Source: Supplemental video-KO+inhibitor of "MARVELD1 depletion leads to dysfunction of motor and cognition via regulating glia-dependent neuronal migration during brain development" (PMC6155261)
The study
The authors use mice lacking MARVELD1, a MARVEL domain-containing protein, in the whole body or in selected cell types, to ask what it does in neuronal migration during brain development. They use the cerebellum as a model and test the involvement of the kinase FAK.

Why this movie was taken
It is one of three time-lapse videos (wild type, knockout, knockout plus inhibitor). Small pieces of cerebellum from 5-day-old mice were cultured on poly-lysine-coated coverslips, and the neuronal cells around the pieces were filmed after 30 h in culture. This one is a MARVELD1 knockout culture treated with FAK inhibitor 14 (20 µM; the methods give 24 h exposure). It is a single transmitted-light view with no stated fluorescent marker. The paper gives 20 min between pictures; the file has 241 frames, only about 86 distinct, so time per file frame is uncertain. No clock or scale bar is visible; "EgretSoft" is a software watermark.

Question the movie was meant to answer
How do cells around a knockout microexplant behave over time, in number, distance and direction of movement, when FAK inhibitor is present?

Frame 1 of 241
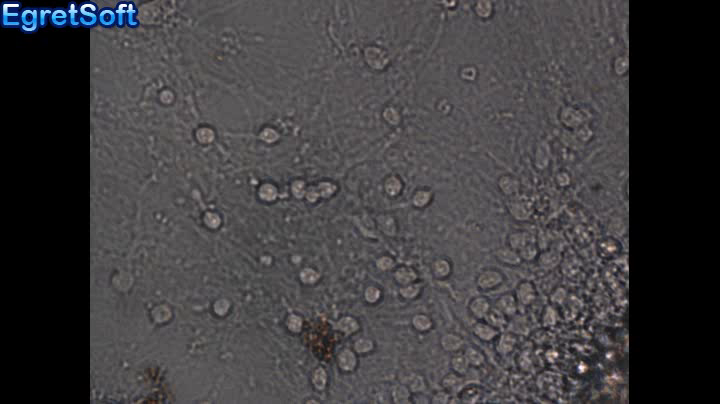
A piece of 5-day mouse cerebellum is shedding neurons onto poly-lysine: the dense, light-scattering mass at the lower right is the explant edge, and the cells beyond it have already left. At this age the external granular layer is rich in newborn granule neurons, so most of the small, round cells are probably granule neurons, though nothing labels them and some larger, flatter ones may be glia. In other microexplant studies, granule neurons extend neurites first, then move their somata along these fibres in steps, as adhesions form and release and actomyosin and microtubules carry the nucleus forward. FAK, a kinase at integrin adhesions, helps control that turnover. Here the cells lack MARVELD1 and FAK inhibitor 14, which blocks FAK autophosphorylation at Y397, is present, so the movie asks how far and how directly they travel when FAK activity is reduced.

After about 30 h in culture, migration is well under way. Somata crowd the explant rim, while others lie well beyond it, singly or in a short row, over a mesh of fine processes that could guide them. Several distant cells carry a thin process, suggesting polarity, but one frame cannot show which are moving. The dark granular clumps are probably debris or dead cells.

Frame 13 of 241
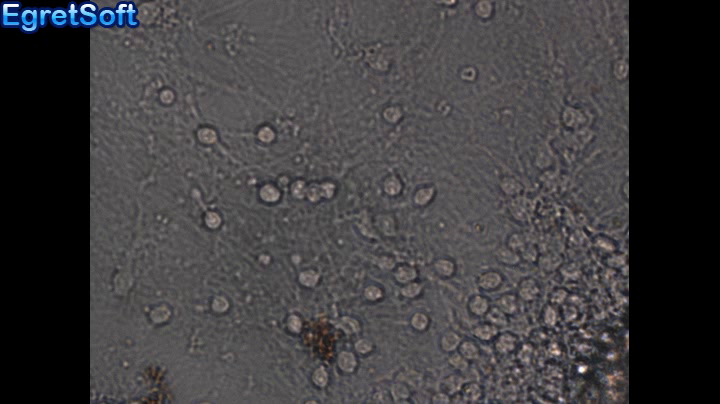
Most neurons that have left the explant are holding position but stay mechanically active, reshaping their somata without travelling. The single cells, and the row of four or five, shift by much less than a cell diameter. One outlying soma goes from tapered to round as it edges toward the neighbour at the other end of a thin process. Another, nearer the explant, rounds up and then draws out a point facing the explant. This fits somata that stay anchored while actomyosin tension changes, perhaps in the pause between migratory steps. Slow adhesion release under FAK inhibition could prolong such pauses, but this movie alone cannot show that.

The explant rim is livelier: packed cells shuffle, and a bright, round cell at the edge becomes elongated, perhaps by re-attaching and polarising. No clear outward wave appears. Far from the rim, one large, smooth cell turns granular and loses the outline on one side while the opposite edge stays sharp. Partial flattening or a small change of focus explains this as well as death would, so its fate is open.

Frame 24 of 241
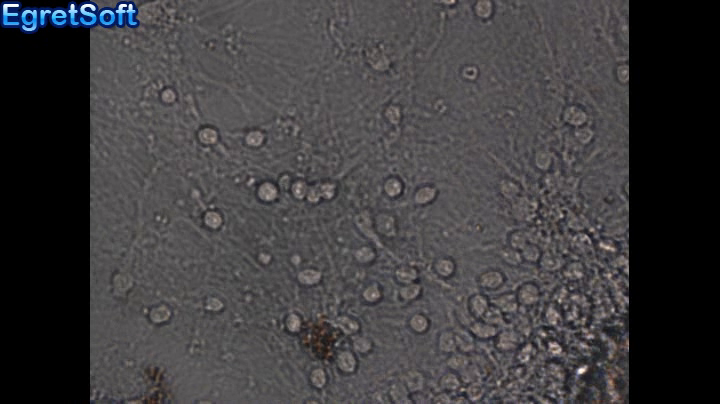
A few neurons now break their pauses with single steps away from the explant, while most stay put. The outlying soma on the thin process jumps over half a cell diameter toward its neighbour early in the interval, becoming tapered, then rounds up and stops. This suggests the soma is pulled forward in a burst, with its trailing side releasing late. A neuron farther along the bottom side of the outgrowth does nearly the same late in the interval, narrowing as it moves outward. Nearer the explant, a faint soma beside a small cluster seems to advance by about a cell diameter or more, then holds its new place.

These steps support the earlier idea of pauses between migratory steps, and show that some displacement continues with the inhibitor present. Step frequency cannot be tied to FAK without the companion movies. The row of cells scarcely moves, and rim somata reshape and jostle without an outward wave. A spindle-shaped cell also shows a longer, clearer process toward the cluster, perhaps extended or newly exposed.

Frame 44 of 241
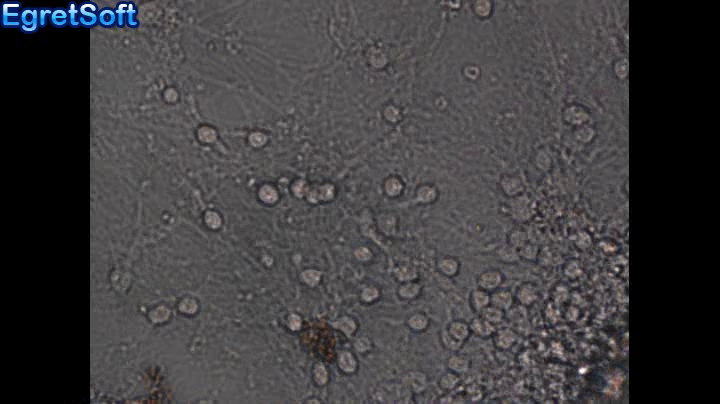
One neuron on the lower side of the outgrowth completes a clear step outward, while most others stay in place. It is probably the cell that narrowed and advanced late in the last interval. Its soma moves about one and a half cell diameters in a burst, roughly one diameter of it between two successive pictures, elongating on the way. It then rounds up and halts about half a diameter short of a stationary neighbour for the rest of the interval. Such a burst fits forward pulling or rear contraction moving the nucleus once trailing adhesions give way. The somata are separated by a narrow gap, so any stop signal from the neighbour would have to pass through a short process; a normal pause would look the same.

The soma that jumped earlier along the thin process now holds, drifting back slightly with the process still attached, as if tethered under tension. The row remains fixed, and an oval soma nearer the explant becomes pointed without travelling. At the rim, one cell rounds into a distinct outline and others rearrange, still without an outward wave. Motility therefore persists under FAK inhibitor, but in few cells at a time; what limits it is not shown.

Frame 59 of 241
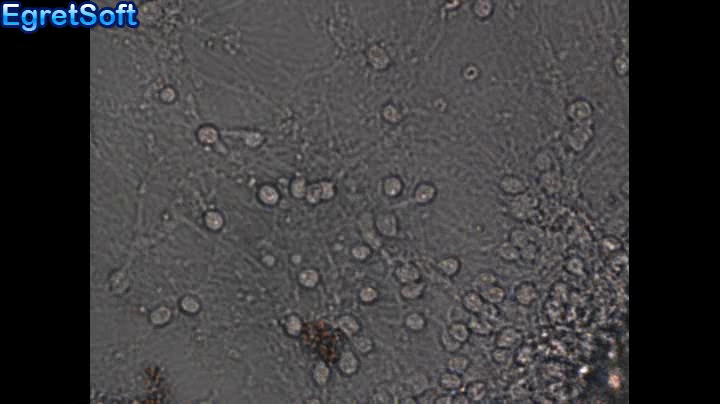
Neurons at the explant rim now do most of the moving: they deform against one another and spread outward, while the cells already out mostly remain paused. In the group of four at the edge, the two leading somata shift by about half a cell diameter over the interval, outward and apart from each other, and one elongates as it goes. A third flattens and loses its sharp outline, either spreading or being squeezed between neighbours. This is probably local competition for adhesion and space, since no wave of cells leaves.

Just beyond them, a rounded soma draws out a point away from the explant without advancing, so polarity and forward tension can evidently build before any step. The tethered outlying soma again tapers and edges toward its neighbour along a clearer process, by well under a diameter, then stays there. Conversely, the pointed soma nearer the explant rounds up in place. These shape cycles without net travel suggest that the force machinery is active but seldom produces a step; whether FAK inhibition causes this is not shown.

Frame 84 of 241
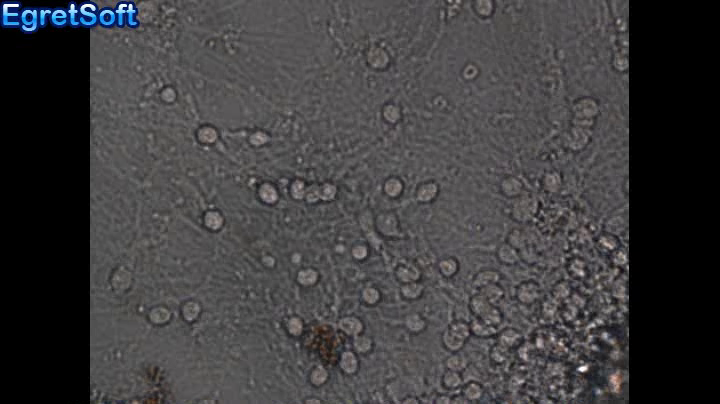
Neurons at the explant rim are still changing shape without migrating outward, so local rearrangement here does not become dispersal. On the upper rim a flat, poorly outlined soma contracts into a compact, sharply bounded one early in the interval, then holds its place; it probably loosened its spread contacts while cortical actomyosin tension rose. Its neighbour farther out stays recognisable until late, then vanishes between two successive pictures. A dark granule lies near its place, but this had been drifting in from elsewhere, so it is no sign of death; flattening, detachment and death all remain possible. In the group of four, the leading soma makes no further advance and settles slightly inward, its outline blurring as the cells press together, so that earlier outward shift did not start an exit.

Beyond the rim, the soma that had drawn out a point rounds up in place, and the tethered outlying soma rounds up again and drifts slightly back from its neighbour. Both suggest polarity that relaxes before producing a step. The spindle-shaped cell holds a clearer process to the nearby cluster. Whether FAK inhibition causes these stalls still needs the companion movies.

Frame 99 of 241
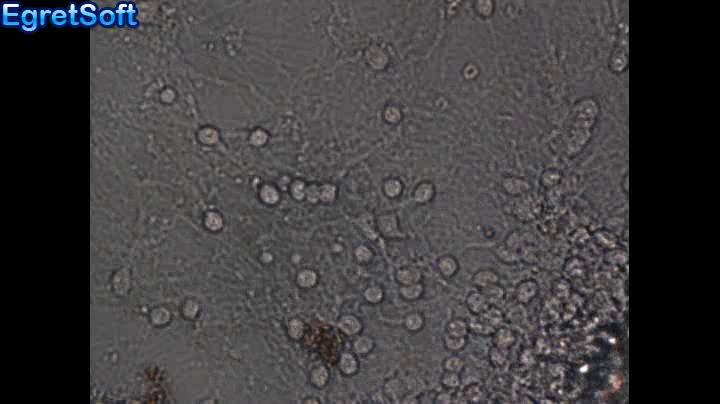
Neurons at the explant rim keep trading places and shape under local tension, and still none makes a clear exit. In the group of four, a soma that was bent against its neighbours rounds into a separate outline midway through the interval and edges outward by about a quarter of a diameter. It probably slips free of compression rather than starting a migratory step, because it then stays beside the others. On the upper rim, the recently compacted soma becomes oval again without advancing, so its contraction was reversible. Farther up, neighbouring somata draw together into one oblong group, probably through cell-cell adhesion.

The tethered outlying soma loses its taper and rounds up while its position hardly changes, another relaxation without a step. The row and the distant cells hold their places. The spindle-shaped cell keeps its process to the cluster, and the small soma beside it shifts only slightly. Contractility thus persists with little net dispersal; this movie alone cannot assign that to FAK inhibition.

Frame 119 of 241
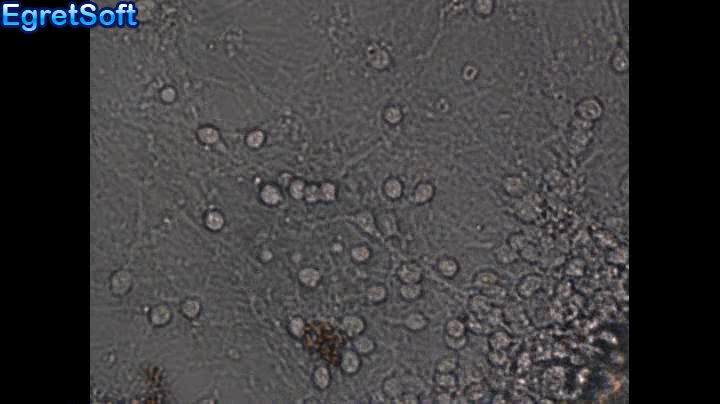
Neurons at the explant rim keep gaining and losing contact with one another, while little of this becomes outward travel. The oblong group above the upper rim comes apart again midway through the interval: its outermost soma rounds into a separate outline, and those behind it turn faint, probably by flattening. If cell-cell adhesion drew them together, it was weak or short-lived. On the upper rim below them, several somata look broader and flatter, as if spreading on the substrate. In the group at the edge, one of two touching somata becomes compact and seems to overlap its paler partner, staying in place.

Beyond the rim, the spindle-shaped cell broadens into a triangular body but keeps its process to the cluster. A second, thin line comes and goes on the side away from the explant and is visible again at the end, either a new process or a background fibre it has met. Spreading without letting go suggests this could be a glial cell. A thin fibre becomes clearer between the nearby cluster and the explant. The tethered outlying soma turns oval and edges slightly toward its neighbour late on, yet another small pull. The row stays fixed, so local remodelling still outpaces dispersal.

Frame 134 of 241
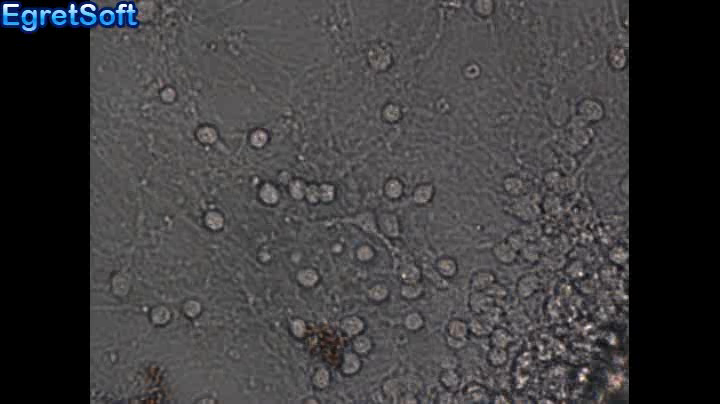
The triangular cell beyond the rim now becomes strongly polarised along one axis without moving its body. The process on the side away from the explant, only a faint line before, is distinct from early in the interval, more than two cell diameters long, and persists. By the next picture the process toward the nearby cluster also thickens. Microtubule-supported extension is likely for the outward process, though a flat process thickening into view would look similar. Process remodelling can thus continue with the inhibitor present, while opposing attachments may hold the soma in place. Its identity, neuron or glia, remains unresolved.

The tethered outlying soma rounds up and drifts back from its neighbour by about a fifth of a diameter, undoing its last small pull. On the upper rim, an elongated soma becomes compact late on, and a flattened neuron between the cluster and rim also rounds up; neither travels outward. The row stays fixed. Some rim outlines fade at the end, but a focus change could explain that.

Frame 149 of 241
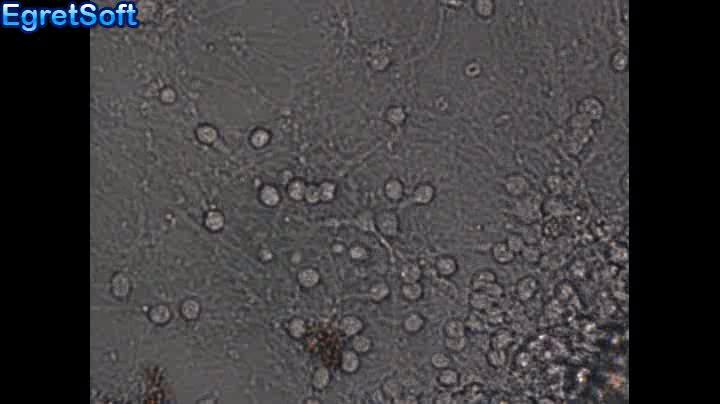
The small neuron between the row and the rim breaks a long pause late in the interval: its soma, stationary until then, shifts outward by nearly half a diameter and becomes oval. The lateness and abruptness fit a burst of nuclear pulling or rear contraction, but this may be only the start of a step. A distant soma farther out tapers at about the same time without travelling far, so polarity again builds before displacement.

At the upper rim, two overlapping, poorly outlined somata resolve by mid-interval into three compact ones, and a blurred soma just inside also rounds up. They are probably sliding out of overlap and regaining cortical tension, not dividing, since no mitotic figure is visible; a focus change may contribute. None leaves the explant.

The triangular cell keeps both opposed processes with its body in place, so the newer one is a lasting extension. The row and the tethered soma barely move: limited displacement continues with the inhibitor present, in very few cells.

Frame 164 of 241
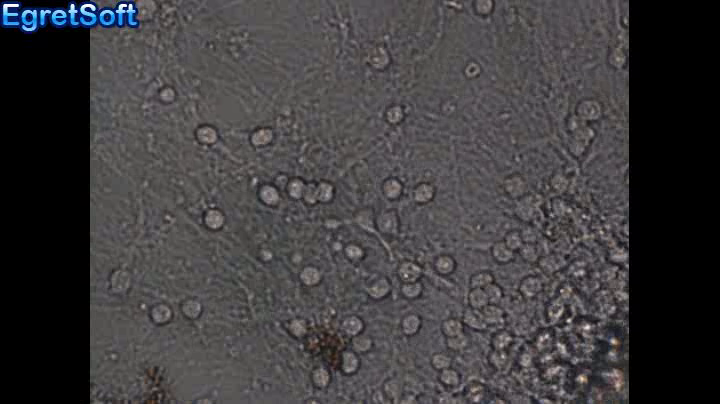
Neurons at the explant rim are easing out of compression rather than setting off. In the group of four, somata that were flattened against each other round up by mid-interval into a tight, lobed cluster that stays put, and the soma just inside them also regains a round outline. Cortical tension is probably overcoming spreading and squeezing, though focus may sharpen some edges. Above the upper rim, two overlapping somata separate late, the one nearer the explant elongating, so contacts there again look short-lived.

The small neuron between the row and rim makes no comparable further advance after its half-diameter shift, so that movement was a brief partial step. The triangular cell keeps its body fixed while its outward process ends in a more distinct swelling, possibly a growth cone or a varicosity. A straight fibre from the cluster to the explant becomes clear midway and persists, through growth, tension or focus. Neurite remodelling thus continues with the inhibitor present while somata scarcely travel.

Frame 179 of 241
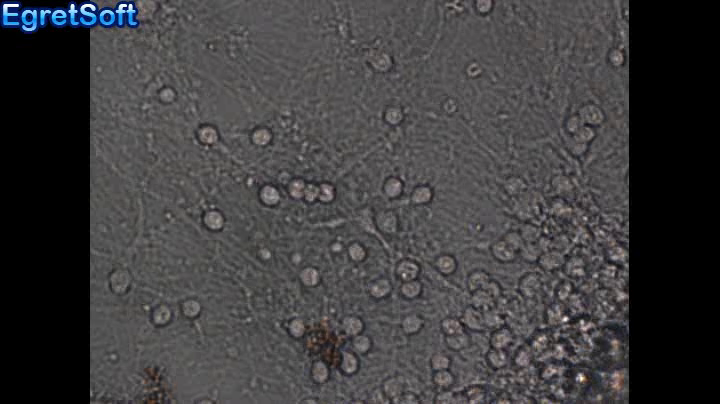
A neuron near the lower rim makes a partial step outward while its neighbours mostly reshape in place. The inner soma of a pair slides about 0.4 of a diameter away from the explant by mid-interval, tucks in beside its stationary partner, and stops. A brief pull ending in contact could explain this, though the pair may simply be repacking.

In the group of four, the rounded somata press together again early, one curving around another, so their escape from compression was temporary. Above the upper rim, a third outline emerges beside the two separated somata and persists, probably a cell that had been hidden by overlap or focus.

One of the distant pair now shows a thin process on its explant-facing side, perhaps a trailing neurite. The triangular cell keeps both processes, but the swelling on the outward one becomes less distinct, favouring a transient growth cone or varicosity. Late on, a soma between row and rim draws a point toward the explant without travelling. Polarity thus remains dynamic under inhibitor, with little dispersal.

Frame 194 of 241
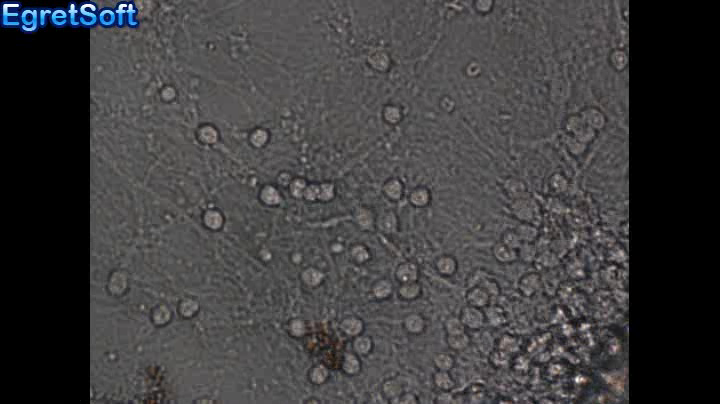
The triangular cell, long held between two opposed processes, now loses its spread body and becomes a rounder, paler soma late in the interval, almost in place. Cortical contraction after some adhesions loosened could do this. Its outward process remains, while the one toward the cluster looks thinner near the soma, so polarity is easing without becoming travel. A focus change between the last views could exaggerate this.

Neurons at the rim follow the same pattern of shape change without exit. In the group of four, one soma still curves around another, but the poorly outlined cells just below resolve late into two rounder somata side by side. At the explant's upper tip, a blurred soma gradually becomes compact and sharply bounded, probably regaining cortical tension. The end soma of the row turns angular, as if pulled by its contacts, yet does not leave. The tethered soma stays within a small fraction of a diameter. Force generation therefore continues with the inhibitor present, still mostly uncoupled from net migration.

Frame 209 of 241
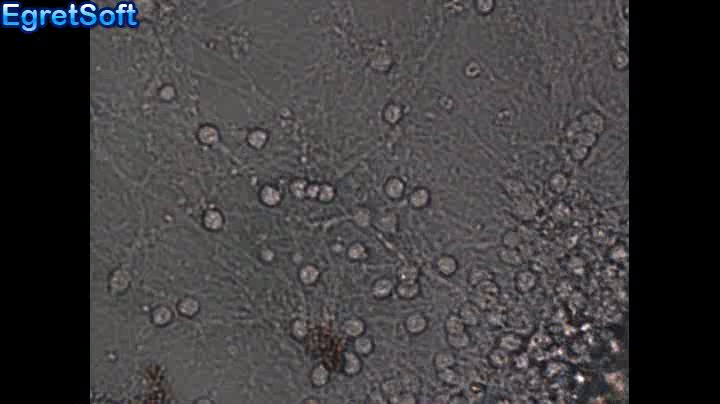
Neurons at the explant rim are still exchanging contacts under tension, and none clearly leaves. In the group of four, the curved and overlapping somata round up early into a broad, three-lobed cluster, then slide over one another again by the end, so their release from compression is once more temporary. The neighbour just inside becomes compact and round but barely shifts. Above the upper rim, the loose group of somata ends drawn into a tighter oblong file along the outgrowth. Renewed adhesion or alignment on a shared fibre could explain this, and it reinforces the view that these contacts are reversible.

Beyond the rim, the triangular cell stays pale and in place and keeps its outward process, which seems to fork partway along from early in the interval. A short side branch, or contact with a crossing fibre, could give this shape. A distant soma and the small one beside the row lose their outlines late, perhaps by flattening, though a focus change at the end could exaggerate this. The row and the tethered soma hardly move. Contractility persists with the inhibitor present, again without dispersal.

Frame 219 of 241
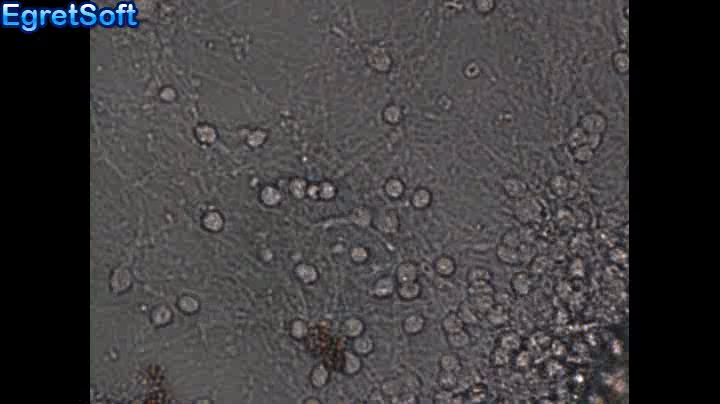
Neurons at the upper rim regroup again without leaving the explant. By mid-interval, the somata that had been lying side by side are drawn into one rounded group. It keeps a common outline to the end, so cohesion is probably outcompeting spreading. At the upper tip, a second soma emerges on the outer side and persists, either by rounding up from a flat state or by sliding out of overlap. The file of somata farther up loosens, with its outermost cell rounding while those behind it blur, another short-lived contact. The group of four stays stacked. A late focus shift sharpens somata deeper in the explant, so their apparent rounding is uncertain.

Beyond the rim, the tethered soma tapers early and barely shifts, and a distant soma that had lost its outline returns as a pointed oval, so it had not died. The triangular cell's outward process stays attached and looks straighter by mid-interval, its side branch hard to see, so any branching is modest and may be temporary. The row holds: tension and polarity continue under inhibitor with little travel.

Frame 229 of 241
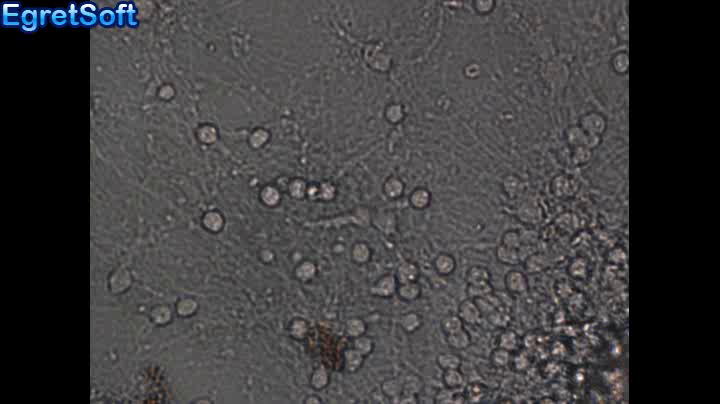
The cohesive group of neurons on the upper rim comes apart again, so its common outline was another short-lived contact rather than lasting cohesion winning over spreading, as I suggested last time. By mid-interval its somata have separate, lobed outlines, and they keep them while staying at the rim. Cortical tension probably rounds each cell as neighbours release or slide out of overlap. A late focus shift sharpens somata below them, including some near the group of four, so their apparent lengthening or compaction is uncertain.

Beyond the rim, the tethered outlying soma loses its taper by mid-interval and rounds up with a slight drift away from its neighbour, again relaxing without a step. The triangular cell keeps its outward process, which looks thicker where it joins the pale body, so polarity is retained with the cell in place. The row holds. Shape and contacts remain dynamic in FAK inhibitor, with no clear outward migration in this interval.

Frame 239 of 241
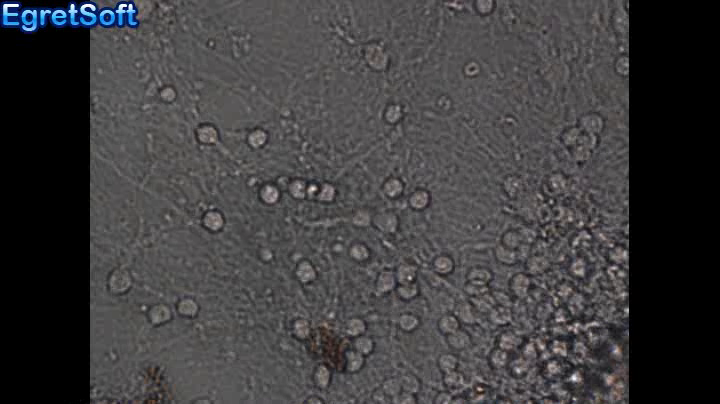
Neurons at the rim make only small adjustments and none exits. At the lower rim, the upper soma of a touching pair edges outward gradually by about a quarter of a diameter without separating. One soma in the group of four flattens against its neighbours as the others blur, and on the upper rim a briefly compact soma loses its outline again, though focus may contribute.

The tethered outlying soma rounds up almost in place, and its neighbour shows a clearer oblique process toward the row from early on, through growth, tension or focus. Far out, a flat, pointed cell becomes a better-defined oval. The triangular cell keeps its place and its outward process, but its pale body is too coarsely recorded here to tell whether it contracts, so its balance of tension and spreading cannot be read.

Across this movie, neurons in FAK inhibitor reshape constantly but take few, short steps. Attributing that to the inhibitor requires comparison with the untreated knockout.

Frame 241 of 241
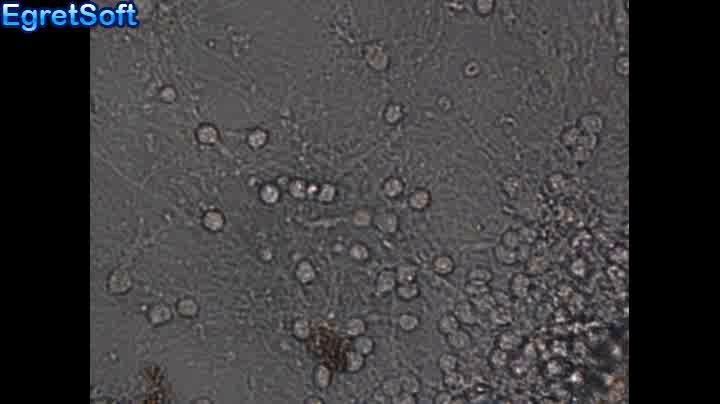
The neurons cannot have moved here, because these last frames repeat a single picture: no new moment of the culture is shown. The tethered soma and its neighbour, the row, the group of four and the touching pair at the lower rim are therefore the same cells at the same instant, and the triangular cell's outward process is still in place. Small differences in outline come from image compression and say nothing about contraction, spreading or whether any cell has stopped for good.

The movie therefore ends with adhesion, tension and neurite remodelling still evident from earlier intervals, but with few, short displacements. Whether FAK inhibition limits those steps in the knockout depends on comparing them with the untreated knockout and wild-type movies.

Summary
Neurons, probably granule neurons, leave a cerebellar explant by extending processes and moving their somata in steps. In other work, this needs adhesion turnover together with actomyosin and microtubule forces (PMC4289176), and FAK affects neuronal migration speed (PMC10213249). Migration is already established at frame 1, with somata at the rim and well beyond it over fine processes. The file holds 49 different pictures, one every five frames; at 20 min apart the movie spans about 16 h.

The clearest steps are over by frame 44. A soma on a thin process advances about 0.7 diameter and a small soma leaves a cluster by about 1.3 diameters, both just after frame 13. A lower neuron then travels nearly two diameters and stops just short of a neighbour. Later displacements are mostly half a diameter or less. Rim neurons keep rounding, flattening and exchanging contacts without a clear outward wave. A triangular cell shows a second process by about frame 120, then becomes rounder by frame 194. The row of cells holds throughout. Contractility and neurite remodelling therefore persist, mostly uncoupled from travel.

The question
Largely answered for this one culture. With FAK inhibitor present, knockout cells remain mobile but travel little. Only three somata beyond the rim show obvious steps, none much beyond two diameters. These go mainly away from the explant, but the tethered soma drifts back by about half a diameter (frames 63 to 178) before returning, and one soma beside the cluster creeps nearly a diameter toward the explant (frames 59 to 241). Most others, including the row, end almost where they began.

In the untreated knockout movie, cells rearrange far more. Over five pictures a tracked soma moves about 0.3 diameter at the median there, against about 0.1 here, and more than half a diameter in roughly 28% of cases against 6%. In the wild-type movie most cells also nearly hold position, though its time base is unclear. This fits FAK activity supporting the extra motility of knockout cells. With one movie per condition, and different crowding around each explant, it is not proof. Rim overlap and focus changes prevent a full count.

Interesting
1. The three long steps all come by frame 44, yet small displacements across the whole outgrowth do not decline later. Long steps may become rarer as the inhibitor acts or cultures mature, or the timing may be chance. My confidence is low with three cells. Inhibitor toxicity is another possible brake, since this compound promotes apoptosis in tumour cells (PMC6998388). Track many explants with vehicle and inhibitor washout, and stain for cleaved caspase-3.

2. The tethered soma repeatedly tapers toward its neighbour, then rounds and drifts back (frames 24 to 239). Pulling may be balanced by elastic recoil or unreleased adhesions. I am fairly sure of the cycling, less so of tension. Cut the process by laser and measure recoil, image paxillin and myosin II, and try low-dose blebbistatin.

3. The lower neuron stops about half a diameter from a neighbour by frame 44 and stays paired to frame 241; a rim soma stops against its partner around frame 179. Contact may slow migration, as reported when granule cells cross other interneurons (PMC5483635), although chance pauses fit too. My confidence is low. Compare pause lengths with and without contact across many tracks, then separate pairs or block candidate adhesion molecules such as N-cadherin.

